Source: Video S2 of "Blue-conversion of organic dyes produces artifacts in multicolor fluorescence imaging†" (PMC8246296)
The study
The authors test how far-red organic dyes behave under ordinary laser illumination, and whether this affects multicolor fluorescence imaging. Their case study images two proteins, EGFR and Tensin2, in COS7 cells.

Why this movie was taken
It is one of a pair in which the red channel is filmed while a second protein carries one of two far-red dyes. Here COS7 cells coexpress RFP-EGFR and SNAP-Tensin2 labeled with the far-red dye CF660R; the other movie uses Alexa Fluor 647. The methods indicate that the cells were fixed. The single grayscale panel should be the red channel (572–624 nm, 561 nm excitation), meant to report RFP-EGFR at the plasma membrane by TIRF; the far-red Tensin2 channel is not shown. Exposure was 500 ms; 90 frames fit the 45 s of continuous imaging stated for the matching figure. No clock or scale bar is printed.

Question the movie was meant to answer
Do the brightness and the spatial distribution of the red-channel signal change during continuous imaging, and if so how?

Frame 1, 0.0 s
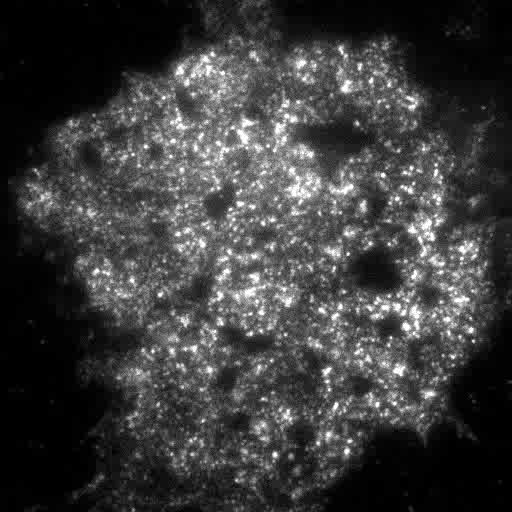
The COS7 cell here has been stopped by fixation, so its RFP-EGFR should report where the receptor stood at the ventral membrane, with no trafficking left to watch. In living cells, EGFR spans the plasma membrane, binds EGF outside, dimerises and signals through its cytoplasmic kinase, then is gathered into coated pits and endocytosed. Tensin2, carrying CF660R through its SNAP tag, is an adaptor of integrin adhesions that links to actin; its far-red channel is not shown here.

The experiment probes whether illumination alone changes the apparent receptor map. RFP bleaching should dim the existing pattern, whereas a far-red dye converted into a red-emitting form (photoblueing, which some far-red dyes show and others do not [PMC11543600]) would add light where Tensin2 sits. That need not look like elongated adhesions: expressed Tensin2 also forms condensates [PMC13396368], and in the companion movie, presumably the Alexa Fluor 647 cell, hundreds of round puncta brighten as the haze fades. New, lasting round puncta are therefore the sign to look for.

At the start, receptor covers nearly the whole footprint as a diffuse membrane haze studded with dense puncta, probably receptor clusters, pits or endosomes just beneath the membrane. Rounded dark gaps probably mark membrane lifted out of the thin TIRF layer, though local receptor exclusion is possible. Thin spikes at the margin look like retraction fibres or filopodia, and faint neighbouring membrane suggests weakly expressing cells. Because EGFR is itself punctate, a single frame cannot separate it from Tensin2; only change over time can.

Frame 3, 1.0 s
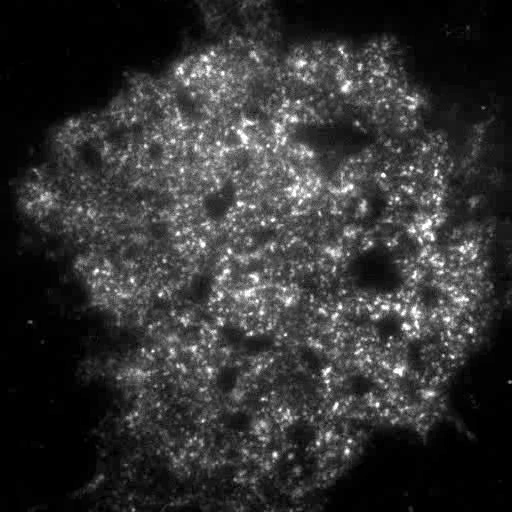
The RFP on EGFR is already losing fluorescence, most likely by photobleaching under the 561 nm laser, while the receptors themselves stay put. The membrane loses about 15% of its displayed brightness within this first second, a little over 9% between the first two exposures alone. The absolute loss is most noticeable across the bright central footprint, yet the same clusters persist around the same dark gaps. Excitation drives some RFP chromophores into permanently or temporarily dark states, so less light need not mean that receptor was lost or internalised.

The fixed positions fit fixation, though one second is a weak test: mobile endosomes could shift visibly in that time, whereas coated pits in living cells would hardly move.

No population of round puncta gains light, so there is no sign so far that CF660R is adding a Tensin2 pattern to this channel. A couple of isolated specks on the glass outside the cell do brighten, possibly blinking fluorophores, but they are too few to indicate dye conversion.

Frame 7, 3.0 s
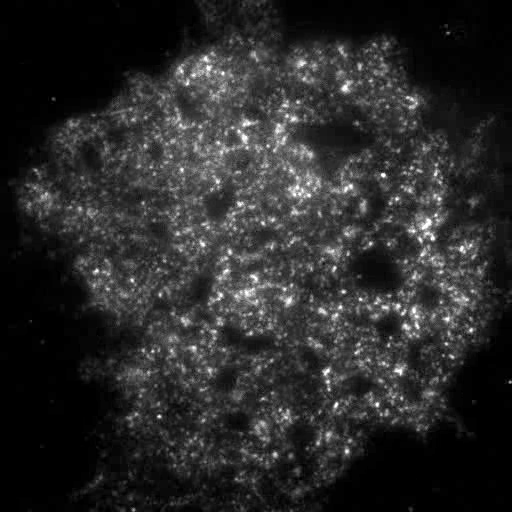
RFP-EGFR keeps fading in place over these two seconds, with the same clusters still outlining the same dark gaps. The dimming is gradual and spans the whole ventral membrane: haze, puncta and the spikes at the margin all weaken together, and by 3 s about 30% of the starting brightness has gone. That fits progressive RFP bleaching better than endocytosis, which would remove or move individual clusters. Three seconds without drift also strengthens the case for fixation, though coated pits could still look stationary on this timescale.

Against this decline, a few sharp spots appear or brighten within the footprint, one briefly inside a dark gap, and others on bare glass. They are probably single fluorophores blinking: RFP molecules returning from dark states, stray dye, or a few red-emitting CF660R products. The emitters on glass show that blinking alone does not identify Tensin2.

Near one edge of the cell, a faint thin streak is becoming easier to see as the haze dims. It is probably a membrane fold or a compression edge; a lone streak is not the gain of many puncta that dye conversion on Tensin2 would be expected to give.

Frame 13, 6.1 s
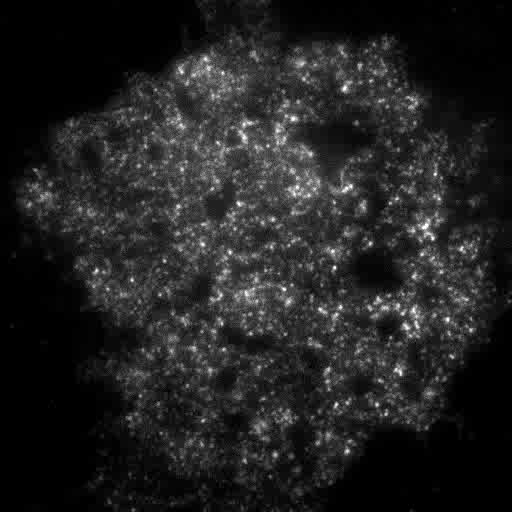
The RFP-EGFR population keeps bleaching in place. Haze, clusters and the margin spikes all dim a little with each exposure, and the membrane is now at about 57% of its starting brightness, while the brightest clusters and the dark gaps they border hold their positions. Endocytosis would pick off or move individual clusters, so RFP molecules going dark across a fixed receptor map remains the better explanation. Some of the graininess in the last frame is probably video compression, so it should not be read as receptors regrouping.

Single emitters behave differently from the membrane around them. A spot just below and to the right of the upper dark gap, bright since the start and not dimming with its surroundings, drops to background between 4.6 and 5.6 s. Another, above and left of the cell centre, lights up at 4.0 s, stays bright for about 1.5 s and then loses more than half its light between two exposures. Specks on the glass noted earlier also disappear. Abrupt loss suggests one or very few fluorophores switching off, but it does not reveal whether they were RFP, stray dye or a CF660R product.

The faint streak I raised earlier no longer stands out. No population of brightening puncta is replacing the fading receptor signal, so dye conversion, if any, remains too small to see.

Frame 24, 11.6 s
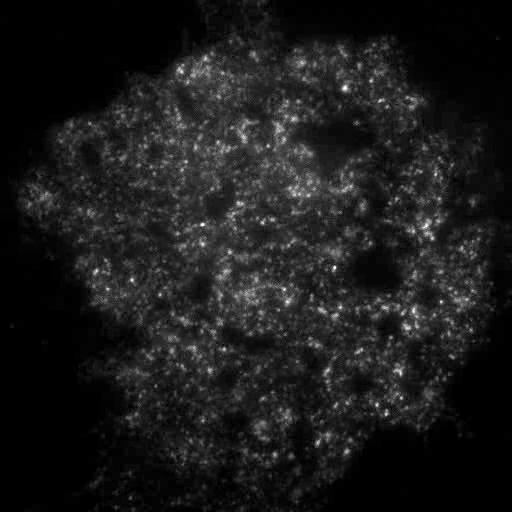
RFP-EGFR goes on bleaching across a receptor map that does not move. Haze and clusters keep dimming through these 5.5 s, to a little under half the starting brightness, while the same clusters and the arc of membrane signal below the cell centre stay beside the same dark gaps. More than eleven seconds without drift or cluster-by-cluster loss makes endocytosis still less likely.

As the ensemble weakens, isolated emitters become easier to see. Two neighbouring spots left of centre are bright around 9 s and weaker by 10.6 s; one lies where a spot had switched on and mostly off again at 4.0–6.1 s, so at least that site can recover. Another sharp spot has appeared nearby by then and persists. A spot beside the large right-hand gap remains bright while its surroundings fade. Such switching probably comes from one or a few fluorophores: RFP recovering from dark states, or occasional CF660R products.

These gains are too sparse to form a growing set of bright puncta or to offset the overall loss, so the remaining pattern still reads as EGFR rather than Tensin2, although rare dye conversion cannot be excluded.

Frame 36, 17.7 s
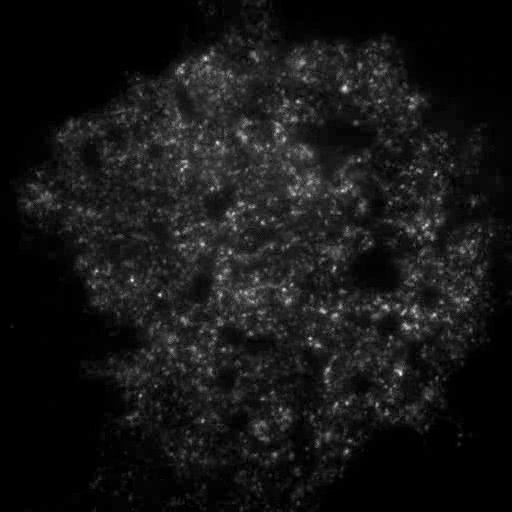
RFP-EGFR continues to bleach on a stationary receptor map. The loss over these six seconds is gradual, about a fifth of what remained. The central haze thins and most clusters weaken, yet the pair of clusters beside the upper dark gap, the patch below it and the rounded gaps all keep their places. Loss shared across the membrane still fits RFP going dark better than receptor removal.

The spot beside the large right-hand gap, which had outlasted its surroundings, stays sharp until about 15.2 s, falls to less than half by about 16.7 s and then partly recovers, still visible at 17.7 s. A dip with recovery suggests a few fluorophores, at least one blinking, rather than a final switch-off. Other points take their turn, including one left of the cell centre that is becoming clear by the end. Their source, RFP or a CF660R product, remains unknown.

Thin, wavy streaks near the cell centre stand out a little more as the haze clears. They were already present at the start and lose brightness with the membrane around them, so they are probably receptor on membrane folds and give no sign of dye conversion.

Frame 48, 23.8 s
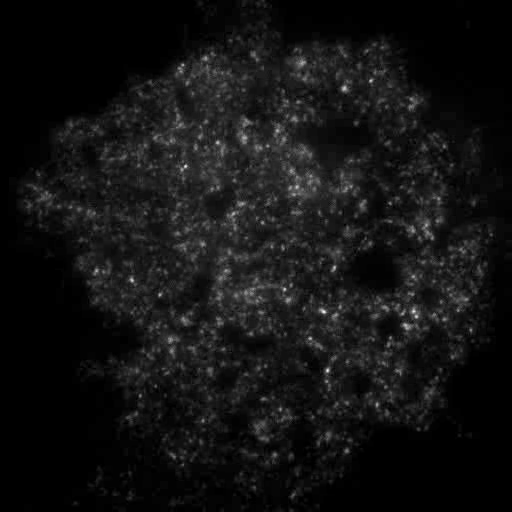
RFP-EGFR is still bleaching in place, but slowly: over these six seconds the haze and most clusters lose only a little light. The paired clusters beside the upper dark gap and the patch below it weaken without moving, and the gaps they border stay open. Slow decay of this kind is common in fluorescent proteins, probably because the remaining RFP molecules bleach less readily or cycle through dark states.

Single points keep switching against this decline. A sharp spot in the lower right of the cell is lost within about a second, while one member of a close pair left of the upper gap brightens near 20.7 s and is still visible at the end. RFP recovery or a rare CF660R product could cause either gain.

The wavy central streaks fade with the surrounding membrane, which favours receptor on folds over accumulating converted dye on Tensin2. Halfway through the recording, the map still reads as EGFR.

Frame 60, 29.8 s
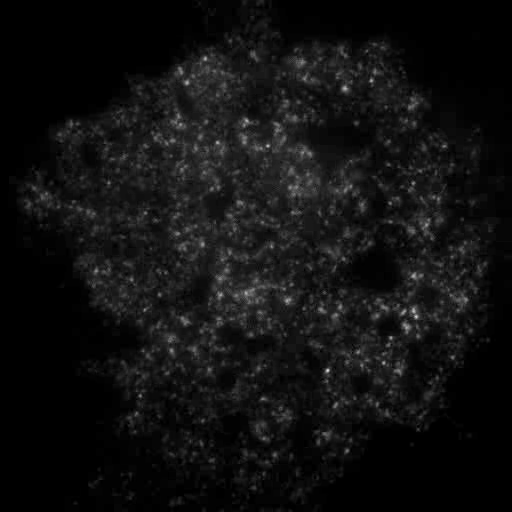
RFP-EGFR keeps bleaching slowly on an unmoving receptor map. Haze and most clusters lose a little more light over these six seconds, while the patch below the upper dark gap, the clusters beside the small lower-right gap and the arc below the cell centre all stay in place. The loss is spread across the membrane, with no sign of receptor uptake.

Single emitters still switch on and off. A sharp spot below and left of the large right-hand gap disappears within a second, and another at the gap's left edge dims, recovers for a few seconds and weakens again. Such recovery is most simply a reversible dark state, so not every loss of light is permanent bleaching. One cluster beside the small lower-right gap also brightens near 26.8 s and then subsides, probably through the same switching.

These gains come and go without building up into a lasting set of bright puncta, so converted CF660R on Tensin2 remains undetected, though rare events could hide among the blinking points.

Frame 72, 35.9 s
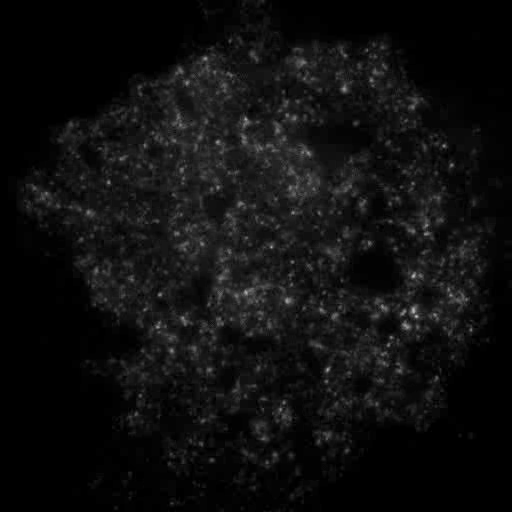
RFP-EGFR keeps bleaching slowly on a fixed receptor map. Over these six seconds the haze and many clusters thin a little further, yet the arc below the cell centre and the clusters beside the small lower-right gap remain where they were, still among the brightest receptor sites. Thirty-six seconds without visible displacement or progressive clearing of clusters gives no sign of endocytosis.

Individual emitters keep switching. One at the left margin of the large right-hand gap flashes for a single exposure at 30.3 s. A sharp spot in the lower left half of the cell appears at 30.8 s and is gone by 34.4 s, while one above the large gap flares near 31–32 s. The bright spot in the lower right dims, partly recovers and weakens again, which fits reversible dark states, but RFP and converted CF660R remain indistinguishable here.

A short streak below and left of the large gap stands out slightly more as its surroundings fade. It was already faintly present, so lost haze explains it better than newly converted dye on Tensin2.

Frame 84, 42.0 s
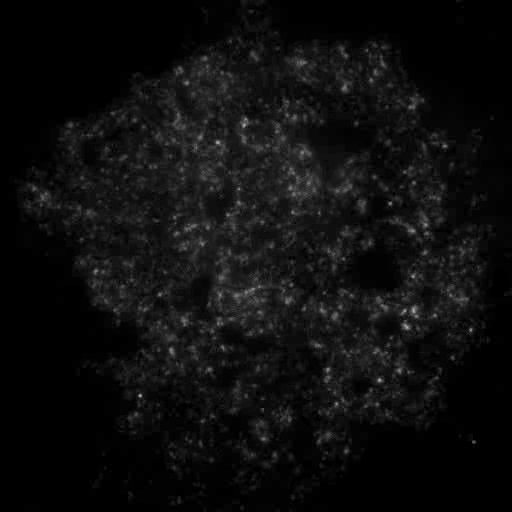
RFP-EGFR is still bleaching slowly in place near the end of the recording. The haze and many clusters, including the bright group beside the small lower-right gap, lose a little more light, but the group, the arc below the cell centre and the open gaps keep their positions. Forty-two seconds without migration or rearrangement is what fixed receptors should show.

Single emitters still switch. One in the lower right appears near 37.4 s and persists, while another left of the large right-hand gap, already lit, brightens to 41.5 s and is lost by 42.0 s. A speck on bare glass below the cell lights up at 36.4–36.9 s, so at least some emitters need not belong to either protein in the cell. At the end one point brightens in the lower left of the cell, and another lights up outside the cell edge where a margin spike had ended, so that one may sit on leftover membrane.

A curved streak above the large gap is easier to see, mainly because its surroundings have faded; its own brightness stays nearly level. Receptor on a membrane fold remains likelier than converted CF660R on Tensin2; the overall distribution still resembles the starting EGFR map.

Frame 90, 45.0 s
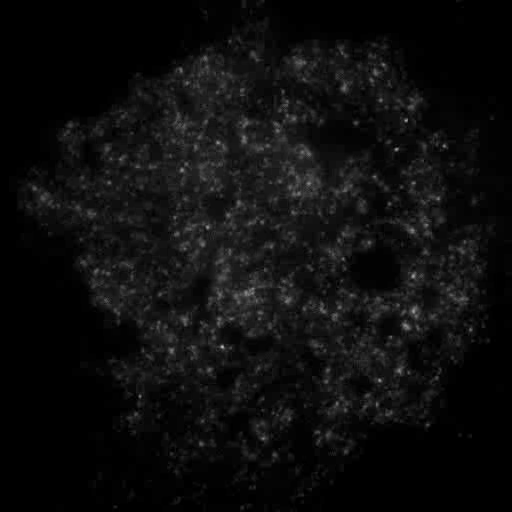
RFP-EGFR ends the recording dimmer but essentially where it began. Over these last three seconds the membrane loses little further light, and the bright group beside the small lower-right gap and the arc below the cell centre stay put. The curved streak above the large gap gains nothing and stands out a little less, which argues against converted CF660R building up there on Tensin2.

Single emitters still switch. One in the lower right flares at 42.5 s and fades over about 1.5 s, another lights up inside the large gap for about a second, and two in the upper right switch on at 44.0 s and are still lit at the end. The emitter in the gap shows that light reaches that spot and is detected from it, so the gap is truly poor in RFP-EGFR near the glass; it may be stray dye, and cannot tell lifted membrane from receptor exclusion.

Over 45 s, then, brightness falls to about 23% of its starting display value while the receptor pattern persists, with no growing set of bright puncta replacing it. Bleaching with sparse blinking explains this. Rare CF660R conversion cannot be excluded. The companion movie, presumably the Alexa Fluor 647 cell, does the opposite: its haze fades while hundreds of round puncta brighten, so a conversion signal of that size would have been obvious here.

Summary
EGFR spans the plasma membrane, where in living cells it binds EGF, signals and enters coated pits. Here fixation has probably frozen that traffic, so RFP-EGFR marks receptor positions at the membrane near the glass. At 0 s it forms a dense haze with many clusters, interrupted by rounded gaps. Under continuous illumination RFP loses light, about 15% in the first second and 43% by 6.1 s, then more slowly, reaching about 23% of the starting display brightness at 45 s. This is probably bleaching plus entry into dark states, with the longer-lasting molecules fading slowly. The receptor map stays in place to well under a pixel: the arc below the cell centre, the clusters beside the small lower-right gap and the gaps themselves are recognisable throughout, so endocytosis is an unlikely cause. Margin spikes and weakly labelled edges largely fade below detection. Single emitters switch on and off, some repeatedly and some on bare glass. Streaks near the cell centre and above the large gap stand out as haze fades but gain no lasting light.

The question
Brightness changes and spatial distribution essentially does not. RFP-EGFR dims strongly, fastest at the start, then gradually to 45 s. The same clusters and gaps remain in the 17.7, 35.9 and 45 s frames; the coarse pattern still correlates with the start at about 0.9, and finer detail less well because noise, blinking and compression grow as the signal falls. The companion movie, presumably the Alexa Fluor 647 cell, shows what conversion would look like: its haze fades while hundreds of round puncta brighten. By the same measure, 557 of 716 bright puncta at its end had gained light strongly since the start, against 9 of 125 here, about as few as blinking would give. So this cell supports RFP bleaching without substantial conversion of CF660R into a red emitter. The far-red Tensin2 channel is not shown, sparse emitters cannot be assigned, and a weak converted signal could still hide beneath EGFR. The two movies are also one cell each.

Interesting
1. Rounded gaps lack receptor signal throughout. The membrane may arch away from the glass there, or EGFR may be locally excluded. The emitter that lit up inside one gap does not decide between them. Similar gaps in the companion cell lack both haze and bright puncta, which mildly favours lifting. A membrane dye in TIRF, with interference reflection or confocal sections, would separate these.

2. Two rounded, partly ring-like receptor patches near the lower part of the cell are present from the start and become clearer by 17.7 s. They could be receptor around endocytic structures, ruffled membrane or chance groupings; confidence is low. Staining clathrin, EEA1 and actin, with super-resolution or electron microscopy, would test this.

3. In the companion cell the brightening sites are round puncta rather than elongated adhesions. They may be Tensin2 condensates, which expressed Tensin2 forms in another cell line [PMC13396368], small adhesions, or clustered dye. The far-red Tensin2 images, an adhesion marker and cells lacking the dye would tell.

